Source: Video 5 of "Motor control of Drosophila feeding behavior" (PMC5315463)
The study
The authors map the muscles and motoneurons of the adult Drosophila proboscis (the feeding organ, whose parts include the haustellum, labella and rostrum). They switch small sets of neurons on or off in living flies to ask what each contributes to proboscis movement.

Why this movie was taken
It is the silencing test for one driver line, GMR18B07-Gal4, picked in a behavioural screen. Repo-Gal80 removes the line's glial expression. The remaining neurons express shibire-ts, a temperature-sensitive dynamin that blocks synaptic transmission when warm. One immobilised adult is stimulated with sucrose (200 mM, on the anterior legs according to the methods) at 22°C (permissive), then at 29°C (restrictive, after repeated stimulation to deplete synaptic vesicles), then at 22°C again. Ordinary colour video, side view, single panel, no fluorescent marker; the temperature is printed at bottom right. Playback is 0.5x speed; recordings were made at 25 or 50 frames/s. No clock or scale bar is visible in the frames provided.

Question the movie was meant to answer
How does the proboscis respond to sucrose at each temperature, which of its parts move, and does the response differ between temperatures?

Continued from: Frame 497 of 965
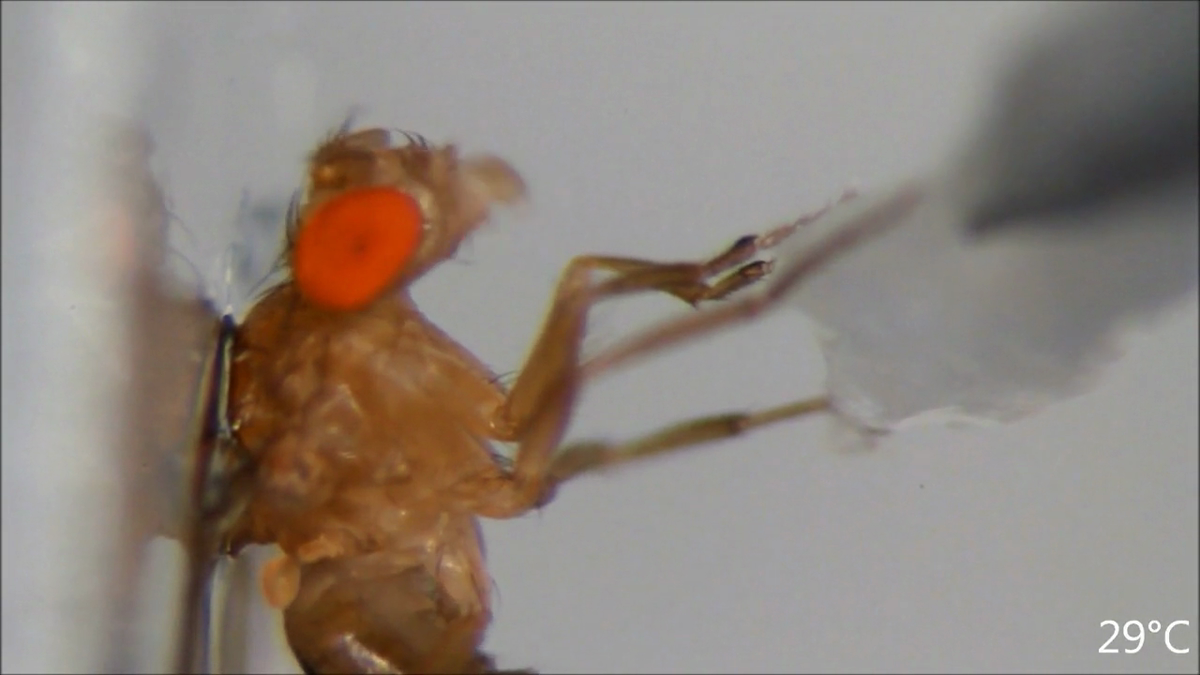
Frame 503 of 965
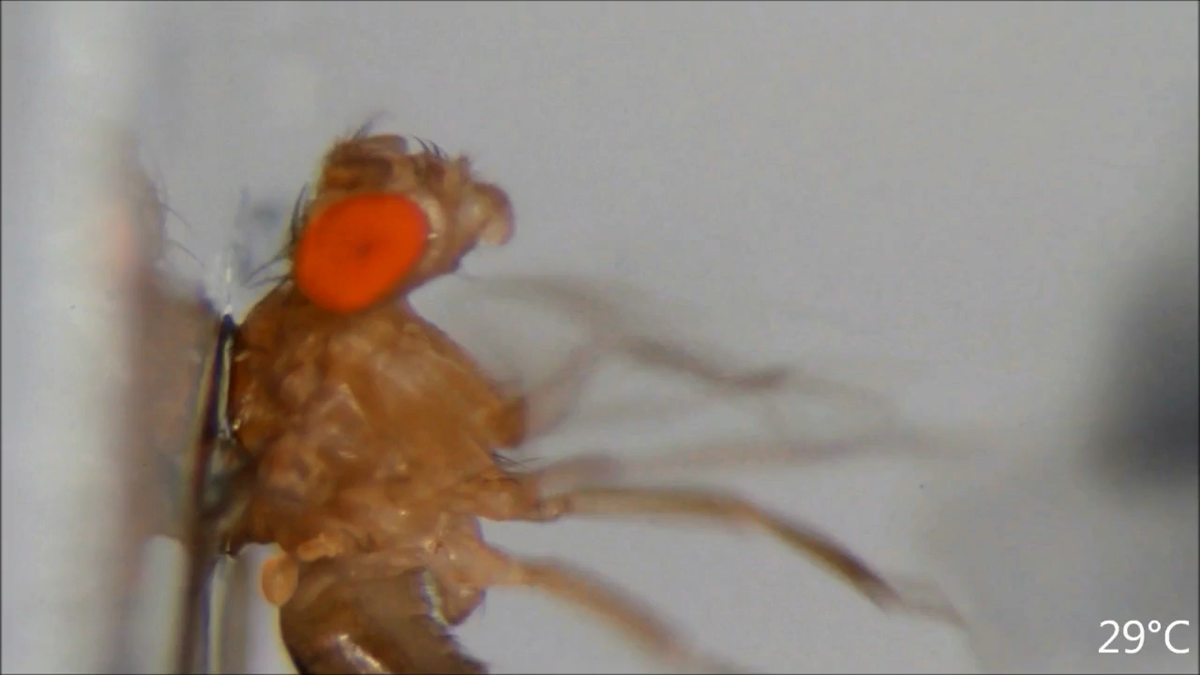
Sugar contact at the forelegs is ending, and the leg motor system switches within a few frames from a steady hold to rapid movement. As the wick drops away, a leg lower on the thorax trails after it, its tarsus still near the edge. This could be active reaching or passive drag by claws and adhesive pads. The forelegs then blur into fast sweeps, and a leg beside the abdomen swings outward, so other legs join in. Loss of foothold probably releases this flailing, as at 22°C, and thoracic motor output clearly survives warming.

The mouthparts pull in but do not fold away completely: a short, hooked tip still shows beneath the face, with the palp down and the rostrum not swung out. Feeding drive may therefore outlast the hold on the wick, perhaps sustained by sugar left on the tarsi. At 22°C the full reach came as the wick withdrew; here the rostrum has not protracted, though too little time has passed to call that a failure.

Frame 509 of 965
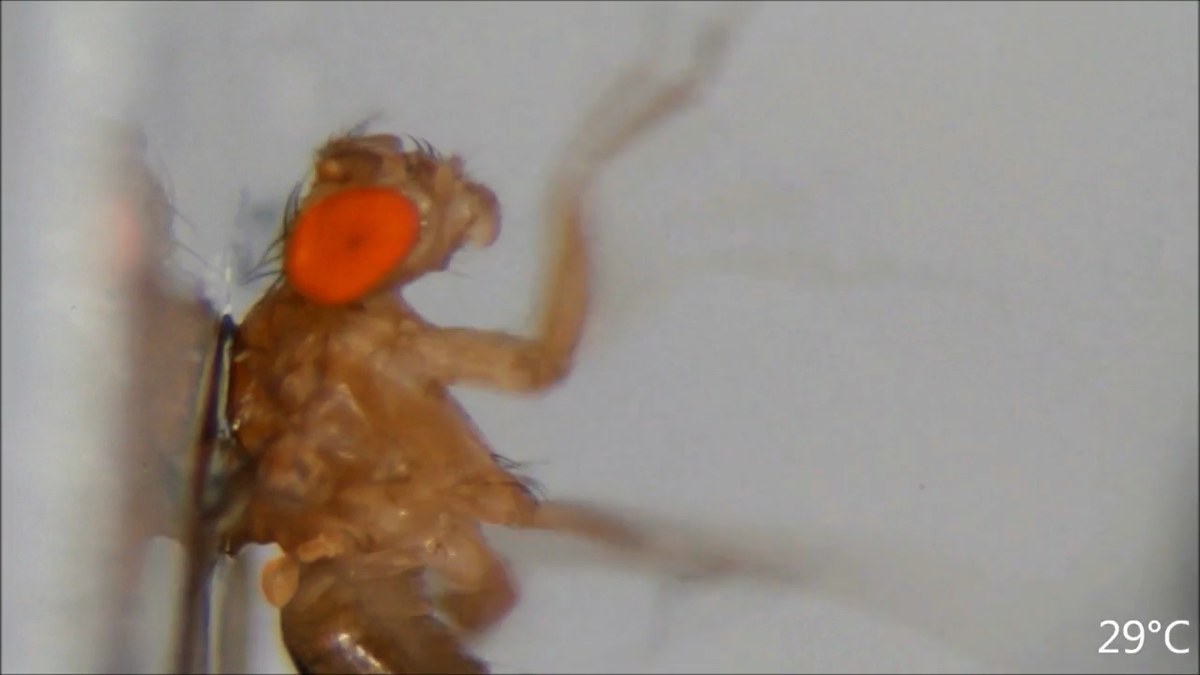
The fly's legs are now flailing at full speed while the proboscis stays almost folded, with no new push. With the wick leaving, a foreleg lifts its tibia up past the face, then swings tibia and tarsus outward about the knee, while its femur stays fairly steady. The leg beside the abdomen folds from its outstretched position. Thoracic motoneurons are therefore driving different joints in different legs within a few frames, which again argues against general paralysis at 29°C.

The mouthparts shift back partly because the whole head does, so the pulling-in I noted before may be partly head movement. The hooked tip still shows just beyond the face, the palp stays down, and the rostrum has not swung out. Holding that posture without the wick suggests lingering feeding drive or slow relaxation. It is consistent with lost rostrum protractor output, but an unchanged posture could also mean that no new extension command has been sent.

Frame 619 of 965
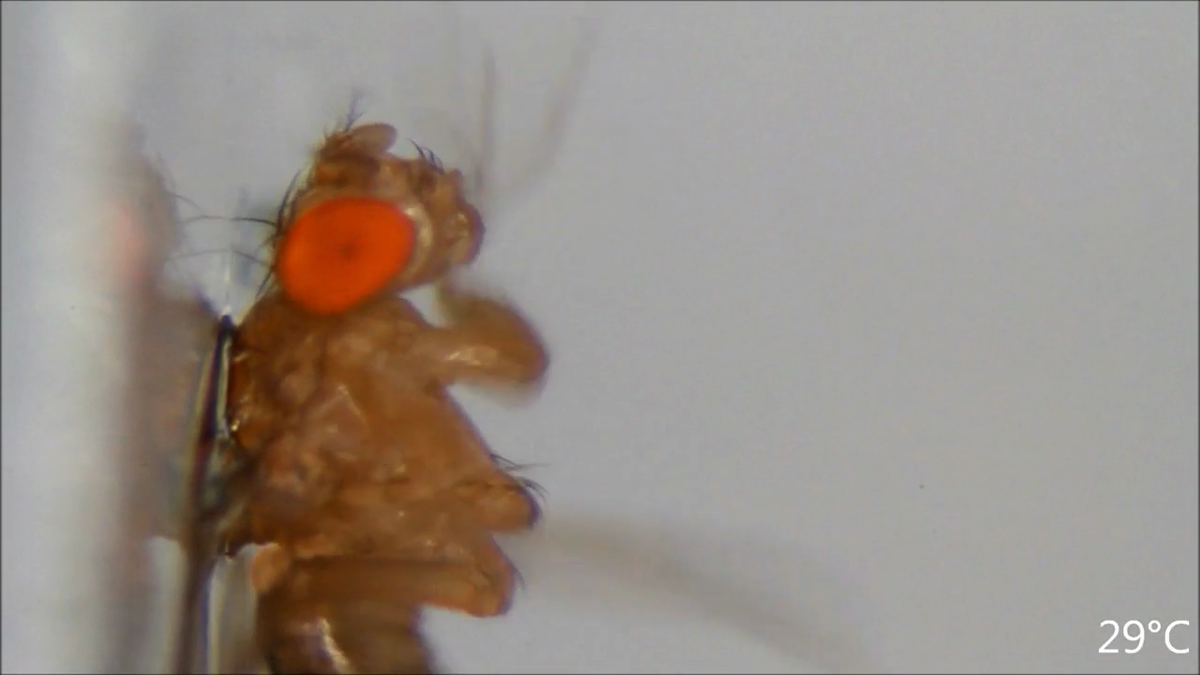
The feeding drive fades at 29°C without the full reach that followed wick withdrawal at 22°C. The mouthparts pull in, push out once more as a short, drooping tip while a foreleg crosses the face, then fold back under the face and appear to stay there. That late push, with no wick in view, suggests that sugar left on the tarsi or persistent central activity briefly renewed the command. The palp again stays down and the rostrum does not swing out, which strengthens the case for a selective loss of rostrum protraction. A very brief reach could have been missed, and falling motivation is still possible until cooling.

The final folding shows that the distal proboscis can still be drawn in, by muscle or recoil, so the hooked posture was not a locked joint.

The legs keep flailing throughout. The forelegs repeatedly fold and reopen at the knee, sometimes passing in front of the face, perhaps as attempted grooming, so thoracic motor output remains strong while proboscis movement stops.

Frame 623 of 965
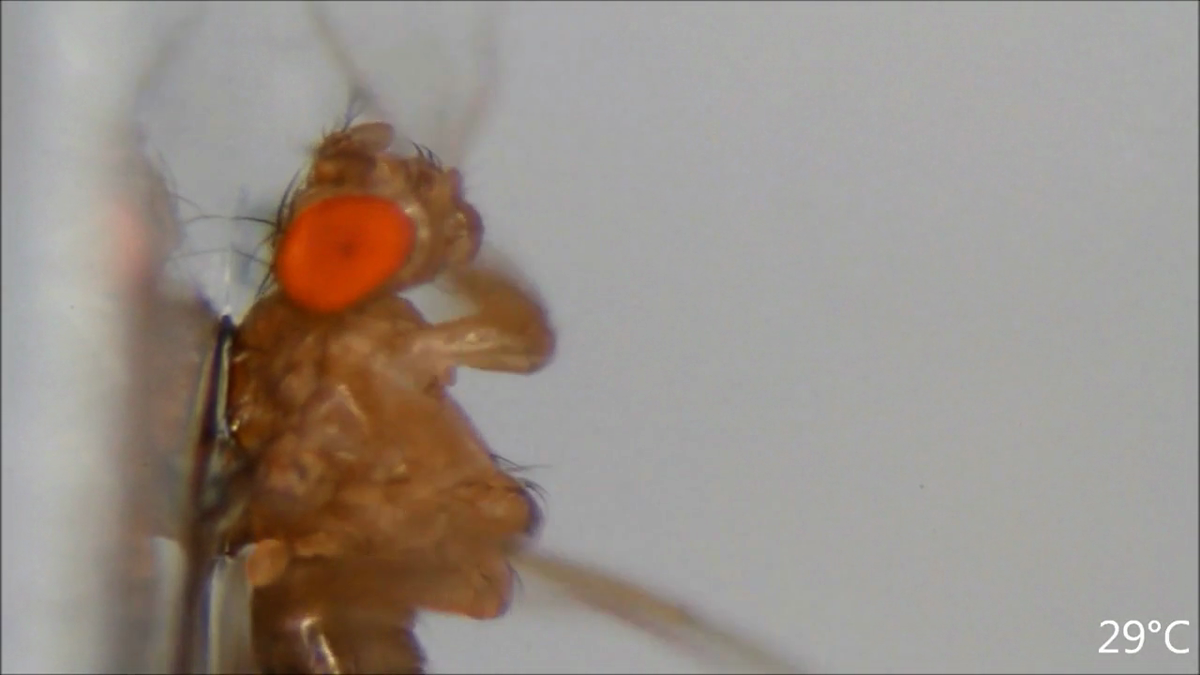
The fly's leg motor system stays active at 29°C while its feeding circuit remains quiet. In one quick step the near foreleg shifts outward and slightly upward at its base, and the thin distal leg segments swing from in front of the face to above and behind the head. The leg lower on the thorax, smeared by motion at first, becomes better defined as it slows or reverses. Motoneurons in the thoracic ganglia are therefore still driving several legs. The overhead sweep could be attempted head grooming or more unsupported flailing. The near-identical postures that follow do not prove that the legs paused, because slowed playback may repeat frames.

No rostrum, haustellum or labella projects beyond the face, although the blurred foreleg crosses just below it and could hide a small movement. With no wick in view, this is probably rest after the feeding drive has faded. It adds nothing to the case for a rostrum protraction defect, which still depends on recovery at 22°C.

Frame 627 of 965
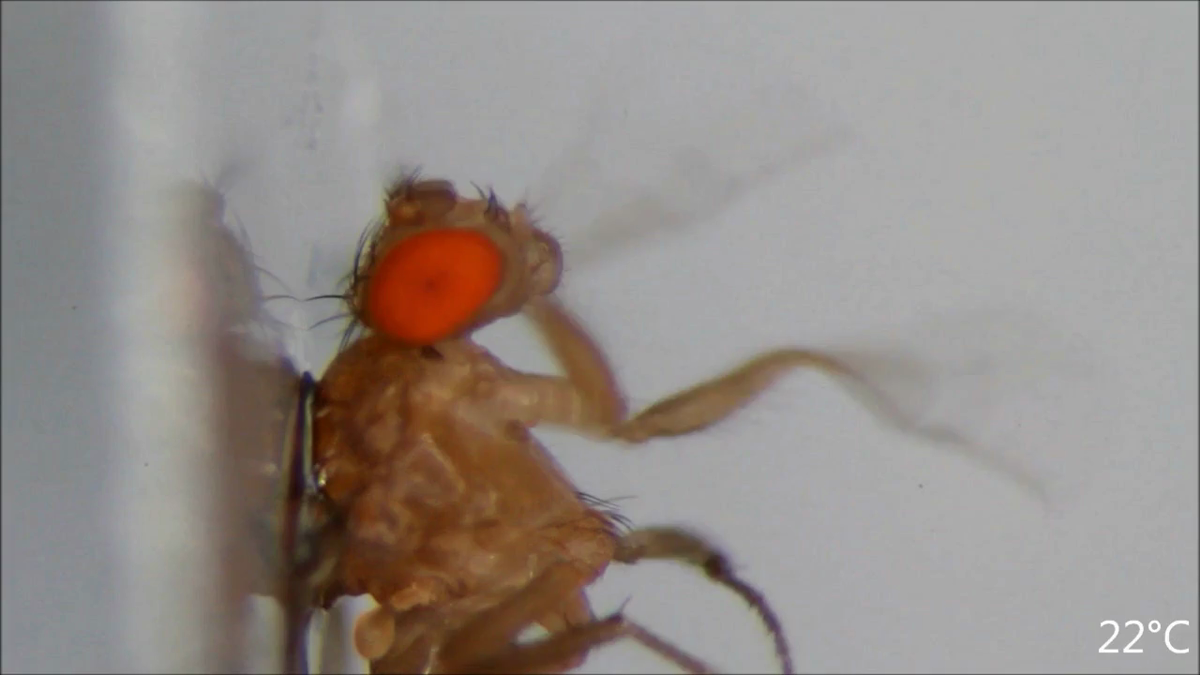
The fly has entered the recovery test: its feeding circuit is at rest again while leg motoneurons remain active. The printed temperature returns to 22°C across another cut, so the new posture is neither a movement nor an instant effect of cooling. One foreleg reaches forward with its distal end smeared by motion, and a faint streak in front of the face is probably another moving leg.

From other work, shibire-ts dynamin regains function on cooling, letting terminals retrieve the stalled membrane and refill vesicles, usually within minutes. The GMR18B07 neurons should therefore be transmitting again, though the cooling time is not shown.

No rostrum, haustellum or labella projects, and no wick is visible, so recovery is untested. If silencing stopped rostrum protraction, the rostrum should now swing out and lift the palp clear when the tarsi taste sugar, letting the haustellum straighten ahead of it. Fatigue, satiety or lasting adaptation would instead predict another weak reach.

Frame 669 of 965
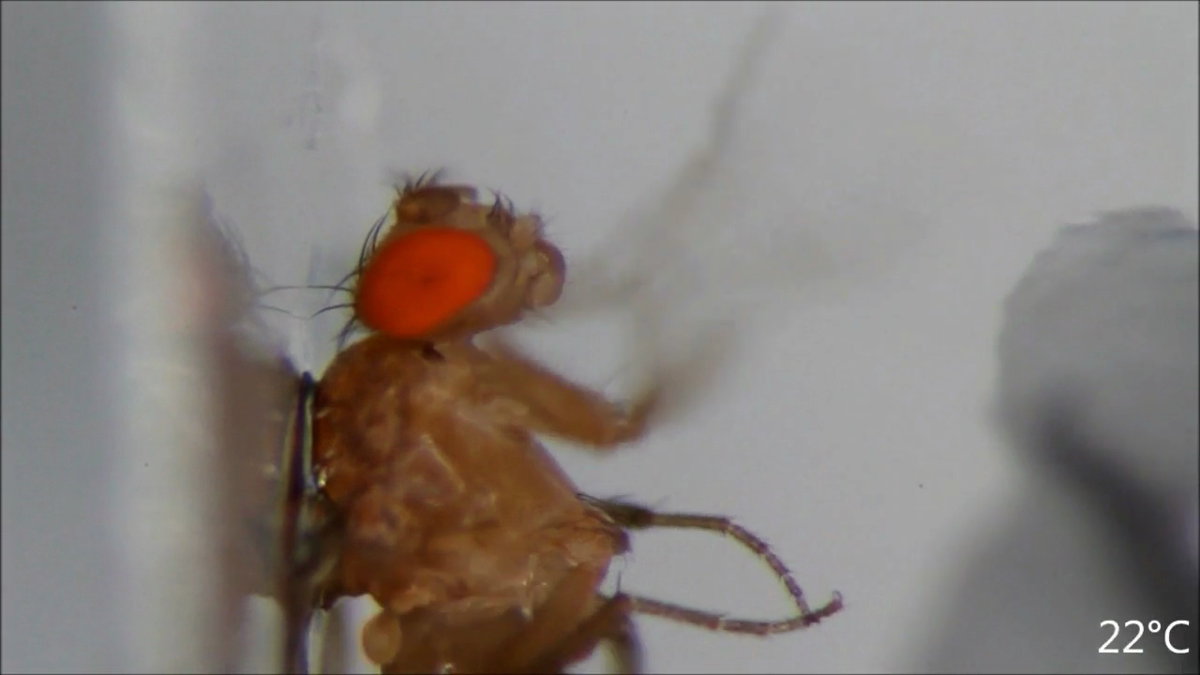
The fly's thoracic motor system drives the forelegs hard at the recovery temperature, while its feeding circuit still awaits sugar. The forelegs sweep repeatedly between a position above the head and an outstretched reach, with femur and knee both changing angle. This flailing began before the wick came into view, so the wick did not trigger it.

Two legs farther back bring their tarsal tips together early on and keep them there, with only a late straightening in one. They may be gripping each other as a substitute for ground. Foreleg motoneurons can therefore be strongly active while those of other legs hold a posture, which limits my earlier idea of one drive shared by all the legs.

The proboscis stays folded, with no rostrum or haustellum projecting, even as the wick nears. A foreleg tarsus swings toward it but a gap remains, so sweet-sensing bristles are probably not yet stimulated. Recovery of rostrum protraction is still untested.

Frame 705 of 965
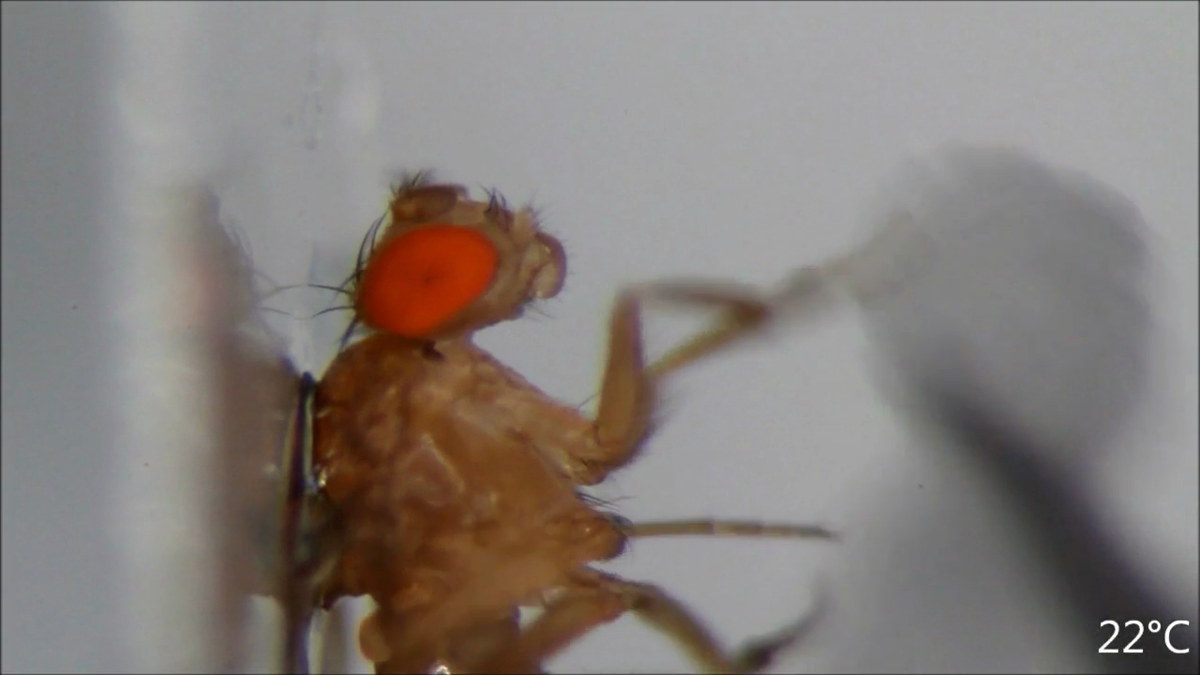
The forelegs find a foothold on the wick and their flailing stops, but the feeding circuit has not yet answered. One foreleg's tarsus reaches the wick's edge while the other is still a blur before the face. Within a few frames both rest there, almost still, with wick and tarsi in similar focus, so contact is more convincing than in earlier trials. When the wick later goes out of focus, the tarsi blur with it, as if claws or adhesive pads hold on. Load or touch signals from the tarsi probably suppress the search movements.

The legs farther back stay paired at first, then part, fold and straighten separately, so their contact was temporary and a foreleg foothold does not quiet every leg.

Sweet-sensing neurons are probably stimulated, yet no rostrum or haustellum projects beneath the unobstructed face. Both earlier trials also began with a delay, so this does not show failed recovery. Adaptation or satiety remains possible.

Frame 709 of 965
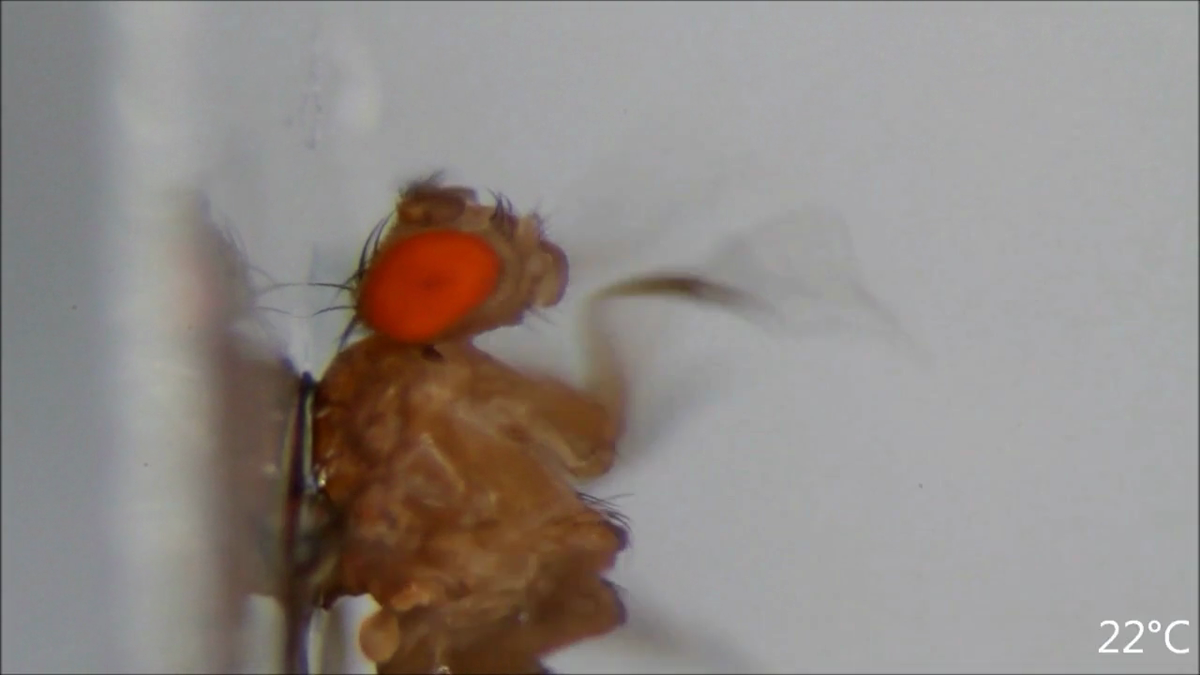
The forelegs lose their foothold and the leg motor system snaps back to flailing, while the feeding circuit still shows no answer. As the wick recedes, the nearer foreleg straightens after it, with its blurred tarsus trailing near the wick's edge, either actively reaching or being pulled by claws and adhesive pads. Once the wick is gone, the knee folds again and the distal segments smear into a broad fan, while the legs farther back also leave their held positions. This repeats what happened at wick withdrawal at 29°C and supports the idea that tarsal load or touch holds the search movements down, since they return almost as soon as the foothold goes.

The head dips slightly, but no rostrum or haustellum emerges beneath the face, so the dip is not evidence of feeding. Sugar may remain on the tarsi, and at 22°C the full reach followed wick withdrawal. The coming moments are therefore the informative ones, and failed recovery cannot yet be claimed.

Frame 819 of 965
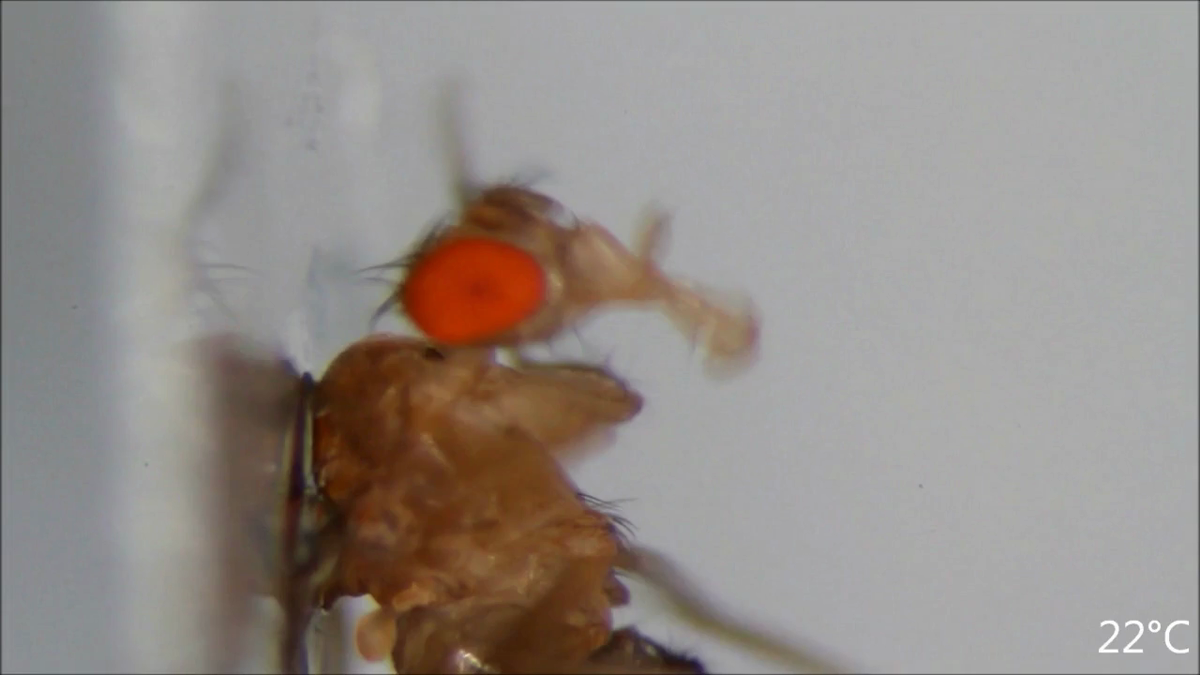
The feeding circuit regains its full reach at 22°C. The face is still closed shortly after the foothold is lost, but then the rostrum swings forward, lifting the maxillary palp clear while the haustellum is still bent, and the haustellum then straightens ahead of it with the labella at its tip, more than two eye lengths from the centre of the eye. As in the first 22°C trial, the full reach accompanies loss of the wick, so sugar left on the tarsi probably sustains the command.

The rostrum swing is the movement missing at 29°C, where the palp stayed down and only a short, hooked tip pushed out. Its return argues against lasting fatigue, satiety or damage, and fits restored GMR18B07 output to the rostrum protractor, directly or through upstream neurons. A direct heat effect on this fly needs a control without shibire-ts to exclude.

The rostrum then stays protracted while the haustellum flexes upward and straightens again several times, ending angled downward. Its joint is therefore driven separately from the rostrum, though head turning adds to the change of angle. Labellar spreading remains unresolved. The forelegs keep sweeping over the head, so feeding and leg search can run together.

